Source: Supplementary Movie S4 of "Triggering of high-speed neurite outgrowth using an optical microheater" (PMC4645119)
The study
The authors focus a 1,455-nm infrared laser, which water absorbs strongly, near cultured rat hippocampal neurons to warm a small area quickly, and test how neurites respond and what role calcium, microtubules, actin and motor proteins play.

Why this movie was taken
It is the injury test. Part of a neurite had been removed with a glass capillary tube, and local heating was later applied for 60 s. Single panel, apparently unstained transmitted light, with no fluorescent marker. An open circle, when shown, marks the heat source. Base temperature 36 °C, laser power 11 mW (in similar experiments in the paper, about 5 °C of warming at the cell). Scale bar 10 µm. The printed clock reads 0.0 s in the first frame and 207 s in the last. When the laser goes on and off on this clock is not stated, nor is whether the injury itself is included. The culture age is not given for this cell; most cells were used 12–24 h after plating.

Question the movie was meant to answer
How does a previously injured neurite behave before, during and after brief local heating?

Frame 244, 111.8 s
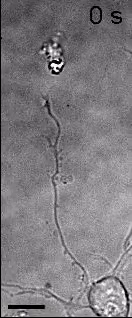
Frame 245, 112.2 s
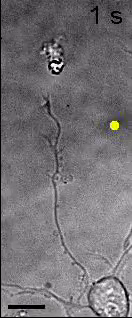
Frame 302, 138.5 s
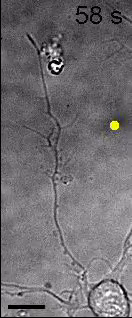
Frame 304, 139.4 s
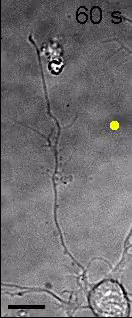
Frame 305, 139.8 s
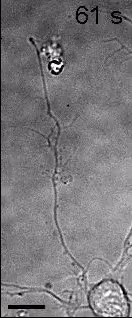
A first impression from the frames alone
The new shaft bows sideways and re-straightens while heat is still on, as if pushed from behind. Seen: around 50–57 s the new shaft curves nearly 2 µm away from its line with a dense front beside the debris, then is straight at 58 s with the heater still on. Established: a shaft under tip traction should be taut, and bowing needs compression or slack. Inference: shaft material may be pushed forward by microtubule elongation or motor-driven sliding against a briefly stuck front, so heated outgrowth may be partly push-driven rather than growth-cone pulled. Slack from a retreating front or local flow are alternatives.

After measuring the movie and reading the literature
One heat-grown neurite bows, then straightens
In one cell being warmed, a regrowing nerve fibre briefly arched about 2 micrometres sideways beside a clump of debris and then straightened as its front end moved forward, so the shaft was slack or compressed rather than pulled tight, but what caused this was not tested.

A neurite that had been cut and had begun to regrow was warmed for 60 s. Late in the warming its new shaft arched sideways beside a clump of debris, then straightened. This is one event in one cell. Whether microtubules pushed the shaft is untested: the movie is unstained, has no tracked beads and gives no height.

The arch is real. It begins near 50 s, peaks at 54 s about 2.3 um off its line and is gone at 58 s, two seconds before the laser marker goes off. Fixed objects move about a pixel or less and no frames repeat.

Did the slack come from a retreating front? No: the dense front holds, then moves forward until 59 s. The traced contour stays near 21 um from 54 to 60 s while the end-to-end distance grows from 19.65 to 20.56 um, so the bow is spent on forward movement. When the front retreats after cooling, this shaft stays straight, although a neurite in Movie S6 does loop while shrinking.

How the slack arose is less certain. Contour rises from 19.9 +-0.4 to 21.1 +-0.4 um just before the peak, only about two combined errors, and the front creeps forward 0.3-0.6 um meanwhile, so it was not firmly stuck. From about 39 s the stretch beside the debris fades while the rest of the neurite does not, and it returns abruptly at 54 s. I infer it was lifted out of focus, so some of the gain may be an existing arch falling into view. Contrast never regains its earlier value, so thinning may contribute.

The thin filament ahead of the front collapses between 52 and 55 s. Its pull is unlikely to have straightened the shaft, but crawling by the dense front remains possible.

My reading is a loosely attached shaft that became too long for its span, arched, and straightened when the front advanced. Slack or compression is well supported for this event; pushing from behind is plausible only. Convection does not readily explain an event that ends before the heat does.

Two of five other movies have looser, unmeasured relatives: an arching neurite in Movie S6 and a curving branch in Movie S2. The paper's figure of this cell jumps from 0 to 60 s, while its Discussion already proposes sliding and pushing. A review describes compression during pauses relieved by advance, and kinesin-1 pushing of tips is known in Drosophila. This is a new instance of a known kind; tubulin marks with beads nearby would decide it.

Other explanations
1. Slack from retreat of the dense front: against it, the front holds or advances from 50 to 59 s, and when it retreats after heat-off (61-74 s) this shaft stays straight. For it in general, a Movie S6 neurite loops while shrinking after cooling, so retraction can make slack elsewhere. About 0.05 here.
2. Collapse of the thin leading filament releases tension: timing fits (frames 296-299), but lateral drift and fading precede it, and loss of pull alone does not carry the front forward. About 0.15.
3. Shaft lifted by climbing or sticking to the debris, then peeling off into the plane: fits the focus change but still needs stored length. About 0.25, overlapping the best explanation.
4. Dense front crawls forward by its own traction and pulls slack straight: fits the second half (54-58 s) and is not excluded. About 0.3 for that half; it does not explain how the bow formed.
5. Convection: the bow forms and vanishes under steady heating, and the paper's bead test argues flow does not cause outgrowth; a slack shaft could still drift. No free beads tracked here. About 0.1.
6. Drift, whole-field defocus or repeated frames: excluded.

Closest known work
Nearest opened: PMC6275320 (passages read), a review: when growth cones pause, material accumulates and microtubules are compressed, relieved by rapid advance; axons take up slack; it doubts that assembly alone pushes. Same pause-load-release idea; differs because it concerns microtubules in growth cones, not a whole heated shaft arching.
PMC4739764 (passages read): kinesin-1 slides microtubules whose minus ends push the tip of young Drosophila neurites. Same push from behind; differs in species, labels, no heat.
PMC4645119 (source): proposes polymerization, sliding and pushing in heated outgrowth; the bow is not reported in what I read.
Search abstracts only: PMC5544698 (bulk forward movement of microtubules), PMC3765352 (hippocampal growth cones on ridges), PMC11082174 (infrared heating of PC12 cells).
Left as new: one visible, timed arching and forward straightening of a heat-grown mammalian neurite shaft.

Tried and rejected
Least-cost tracing jumped onto the debris edge at 293, 296, 297 and 303, and a row-wise tracer mistraced 296, 297 and 299; those contour values were dropped. Landmark traces with jitter errors replaced them; the landmarks were hand-read, so the errors do not cover a wrong choice of landmark. A check's trace at 294 and 296 departs from the pale shaft in places, so the 50-52 s contour may be somewhat off. Retreat slack was tested against the post-heat retraction. Drift and whole-field defocus were tested and rejected. Movie S5's hook was rejected as a repeat because it is stable. Not run because impossible here: lattice marks, beads, height, motor inhibition.

